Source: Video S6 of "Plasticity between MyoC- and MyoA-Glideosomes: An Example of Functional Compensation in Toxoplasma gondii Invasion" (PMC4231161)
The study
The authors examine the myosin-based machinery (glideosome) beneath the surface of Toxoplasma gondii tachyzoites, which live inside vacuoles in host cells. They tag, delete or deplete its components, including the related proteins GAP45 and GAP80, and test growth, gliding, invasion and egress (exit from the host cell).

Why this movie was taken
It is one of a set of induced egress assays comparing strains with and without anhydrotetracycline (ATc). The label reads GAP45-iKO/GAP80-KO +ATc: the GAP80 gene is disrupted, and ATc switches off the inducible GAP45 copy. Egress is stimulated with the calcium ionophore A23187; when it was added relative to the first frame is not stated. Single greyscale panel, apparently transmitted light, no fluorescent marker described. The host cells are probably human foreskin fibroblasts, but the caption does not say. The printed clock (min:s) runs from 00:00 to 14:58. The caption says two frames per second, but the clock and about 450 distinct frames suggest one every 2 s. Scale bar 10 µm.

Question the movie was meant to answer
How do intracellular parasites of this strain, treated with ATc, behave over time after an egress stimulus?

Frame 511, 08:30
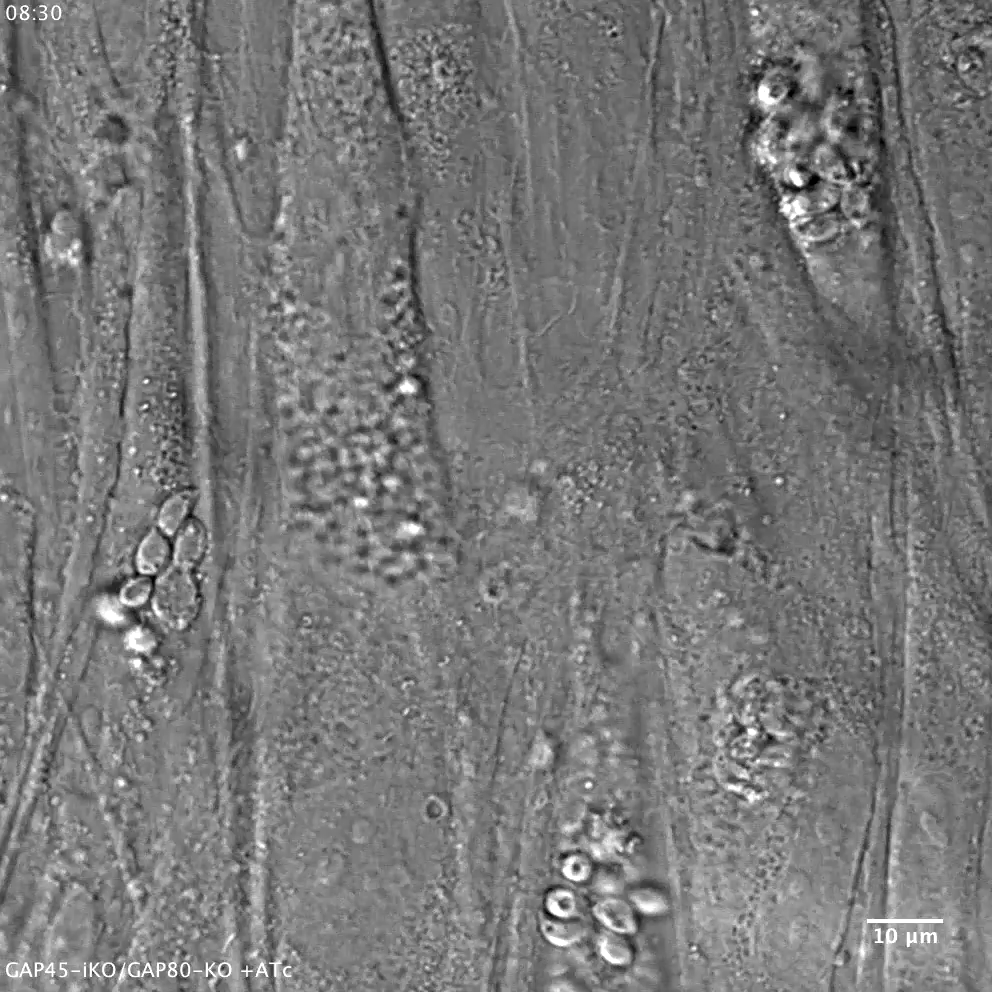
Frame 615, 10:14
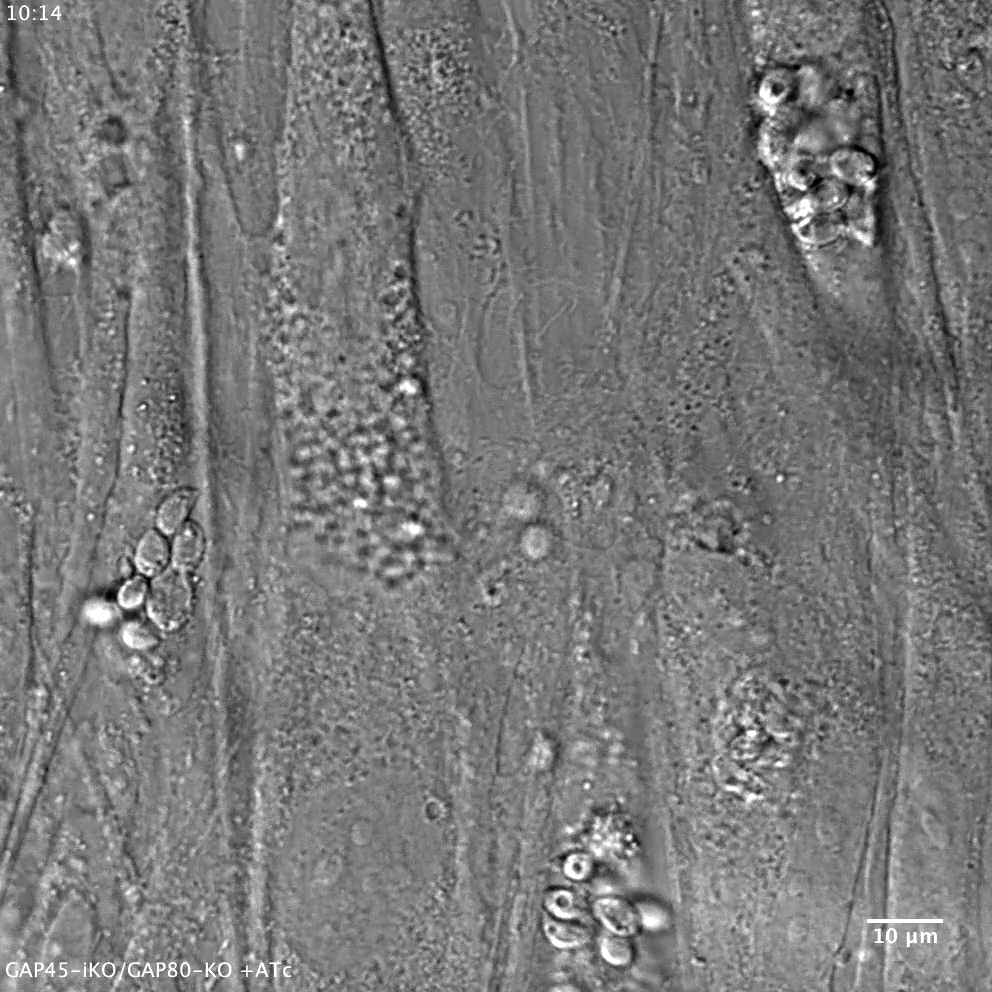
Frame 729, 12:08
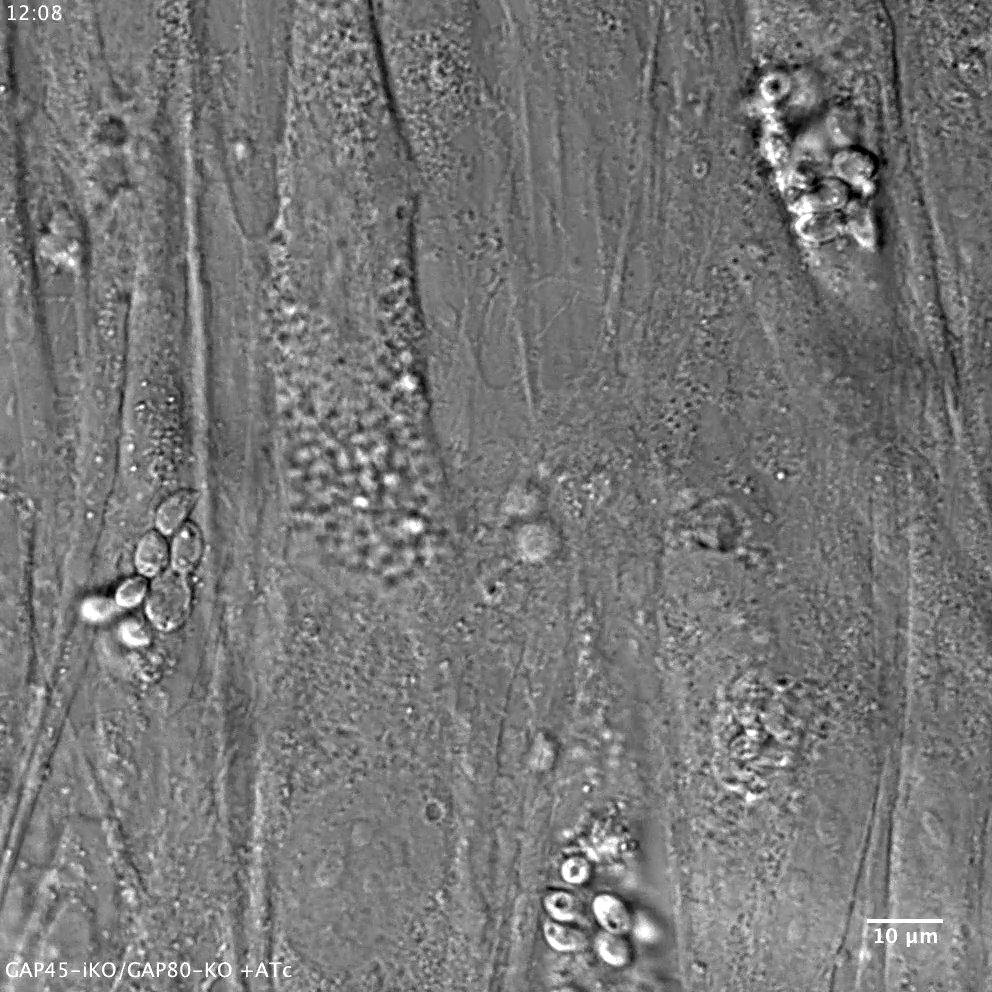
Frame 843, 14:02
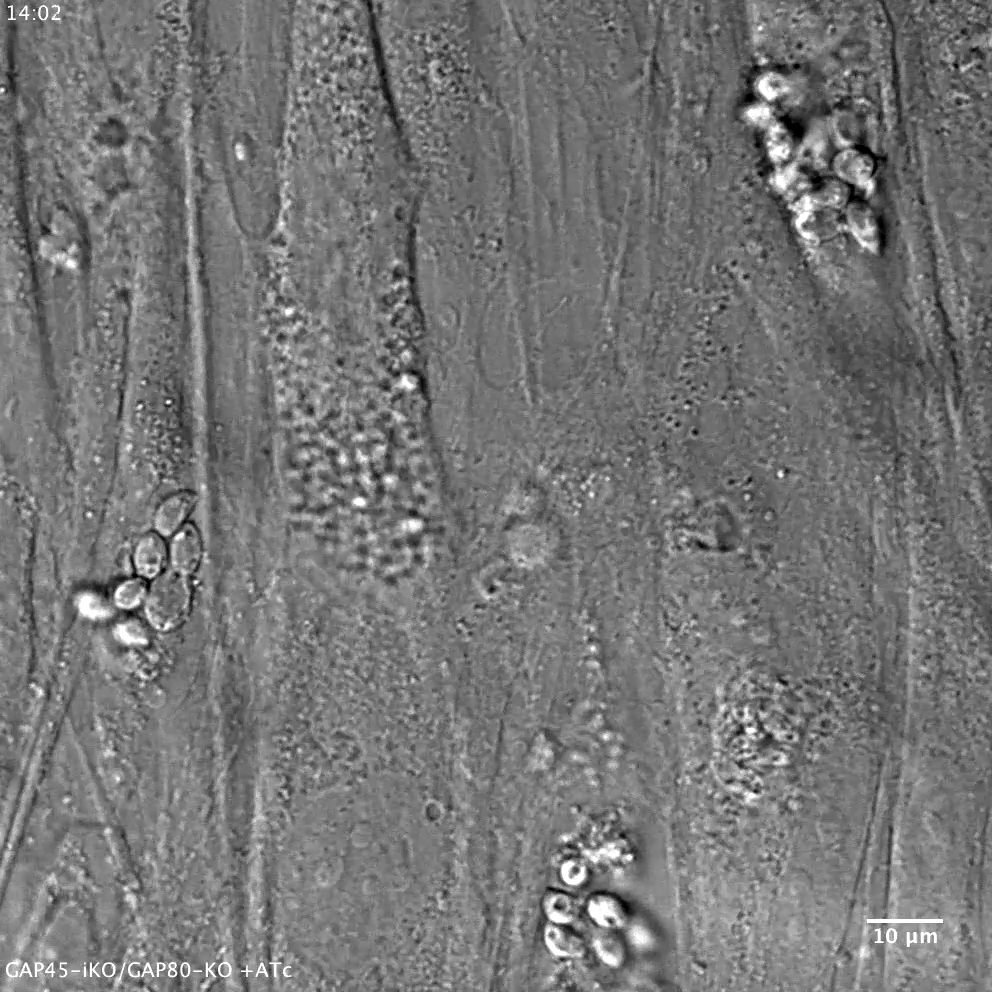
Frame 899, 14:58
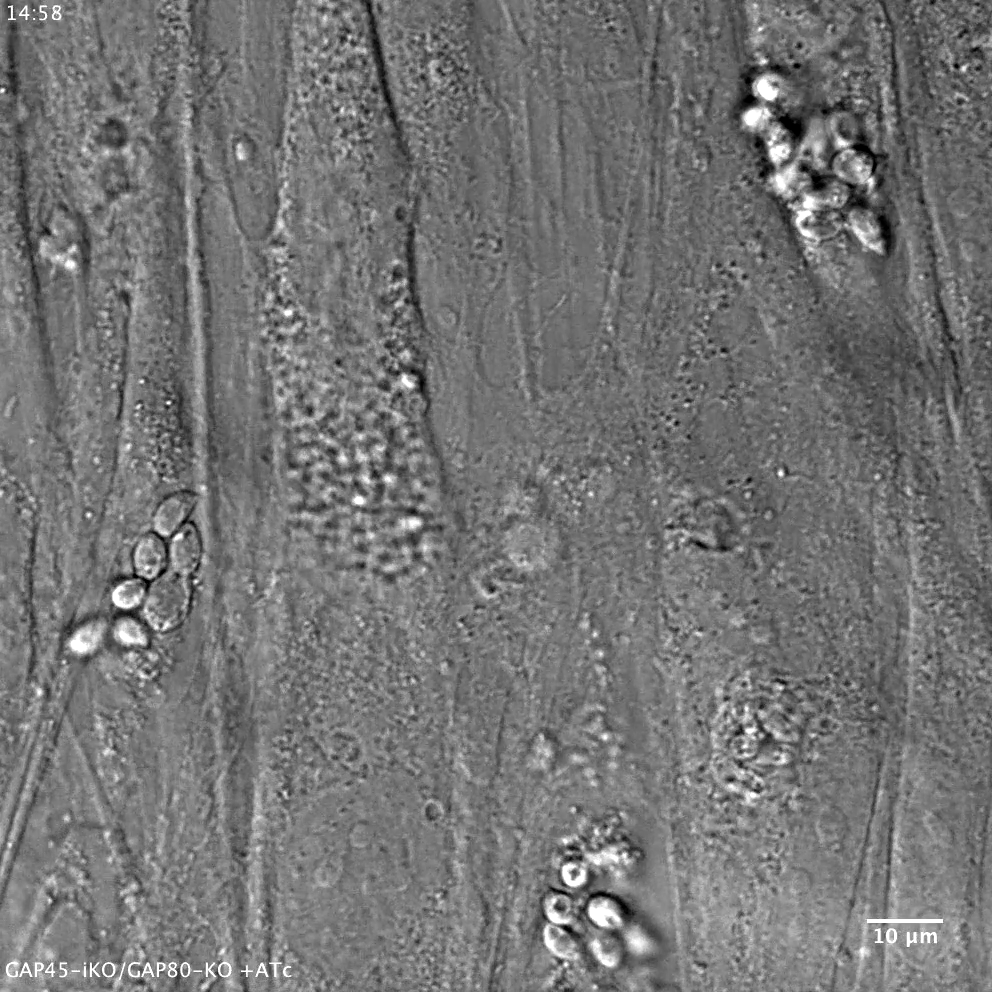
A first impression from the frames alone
A stalled parasite starts moving again in the last half minute and is still moving when recording stops. Seen: this parasite is nearly still until about 14:32, then pivots, elongates in outline and travels roughly 4 µm along the outside of the group, ending aligned with a host fibre. The mean speed, about 0.17 µm per second, is much faster than its first slide. Inference: residual motor activity, a tether giving way, or host retraction. A pivot followed by movement along the long axis would resemble motility, but part of the travel may be tilting into view. The assay may have ended just before a delayed exit, so 'no egress' might mean strongly delayed egress in a few parasites.

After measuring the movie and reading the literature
A stuck parasite swings sideways as recording ends
In a movie where parasites lacking two motor-anchor proteins fail to leave their host cell, 1 of 23 rounded parasites, already poking out of its group, swings about 50 degrees sideways in the last 26 seconds, and one such swing cannot show whether it moved itself or was released passively.

After ionophore, these parasites round up and stay beside one another. In the left-hand vacuole one was pushed to the outside of its group at about 6:40-9:30 and then sat there, bright and above focus. Does it start moving again at the end?

It does, and it is alone. Of 23 rounded bodies counted in three groups, 1 moved in the last 26 s; the other 22 moved at most 0.29 µm. Its centroid moves 3.8 µm from 14:32 to 14:58, in bursts of up to 0.35 µm/s, and is still moving in the last interval. Nearby host patches, fibres and sisters move at most 0.07 µm, and drift, focus and clock are steady. Neither imaging nor bulk host retraction explains it.

The first reading needs correcting. The parasite mainly swings sideways: 3.7 µm sideways, 1.2 µm outward, 52 degrees of turning about a point just beyond its inner end. Elongation depends on the threshold. It had already turned slowly by about 14 degrees over the 20 s before, so it was not quite stalled.

The cause is untested. Parasite actin was not blocked, depth was not measured, and the recording stops mid-movement. I favour a protruding body hinged at one end that came free on its outer side (50%). A decaying release fits better than constant speed, but both miss by about three times the jitter, because the speed rises again twice. That counts against a single smooth release and keeps residual motor activity alive (35%).

The swing is not shown to repeat. The related GAP45-iKO +ATc movie has none of this size (0 of 1), while the same scan detects movement in all four egress-competent movies. No second movie of this strain +ATc exists.

The source paper reports no egress for this strain, and no gliding trails (parent strain in Figure 7). Ionophore was added just before filming of up to 15 min, against 5 min in the fixed assay, so late movement would go unscored. But this parasite ends beside its group; delayed egress is not shown.

Another group has already shown that parasites without GAP45 can move while egress is blocked, at about 0.5 µm/s (PMC3954763). What is left as new is one hinged swing in one parasite that also lacks GAP80. Longer, three-dimensional recordings of many vacuoles with parasite actin blocked would decide it.

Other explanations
1. Residual parasite motor activity (about 35%). FOR: repeated bursts, motion continuing at the end, speeds of 0.15-0.35 µm/s in the range published for glideosome mutants (GAP45 knockout 0.5, MyoA knockout 0.2 µm/s). AGAINST: mainly sideways, about 1.2 µm outward gain, 1 of 23 bodies, a single unrepeated swing. Not excluded.
2. Fluid flow or convection pushing an exposed parasite (about 8%). FOR: it lies above focus. AGAINST: other bright protruding bodies did not move (22 of 22 others still). Not directly testable here.
3. Tilt, roll or refocus as the whole cause (about 5%). FOR: defocused body, shifting shading. AGAINST: 3.8 µm movement of a body about 5 µm long, area 669 to 709 px, surroundings unchanged. It probably contributes.
4. Bulk host retraction (about 2%). AGAINST: local host patches and fibres move no more than 0.07 µm; a fine unresolved process is not excluded.
5. Stage drift, splice or repeated frames: rejected.

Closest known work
Nearest: PMC3954763 (opened). GAP45 knockout tachyzoites are blocked in ionophore egress, yet extracellular ones still glide (about 0.5 µm/s), spherical ones more slowly; Act1 knockouts also keep residual motility with egress blocked. Same: movement without egress after GAP45 loss, in rounded parasites. Differs: GAP80 intact, extracellular gliding rather than a swing beside an unexited group. It also contradicts the source paper on GAP45-depleted gliding trails. Left as new: one hinged swing with GAP80 also missing.
PMC5242020 (passages): act1 and mlc1 knockouts lose egress while a minority stays motile; restates the gap45 result.
PMC11631758 (passages): pendulum/patch gliding is back-and-forth and actin-driven; this swing is one way.
PMC4231161 (source, passages): no egress, no trails.
Other papers were seen only in search lists.

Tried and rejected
Drift, splice, duplicate-frame and focus checks: negative. Travel along the long axis: rejected by decomposition. Local bulk host retraction: no matching displacement.
Local-flow scan per 10 s in S6 and S4: strict threshold finds only this event; at a lower one, other S6 events reach 0.75 µm and S4 events 0.62 µm (S4 single-step maximum 1.05). Positive controls S1, S2, S3, S5: events in 63-100% of steps (intervals differ, so rates are not compared). A first attempt at this scan printed nothing.
Added on review: body-by-body template matching, 1 of 23 moving, and two displacement models, neither fitting within jitter.
Against my reading: renewed bursts; better than nothing but poor release fit. Against the first reader: slow turning before 14:32, little axial gain, elongation depending on threshold. Before about 14:00 the segmentation sometimes merges neighbours; those values were not used.

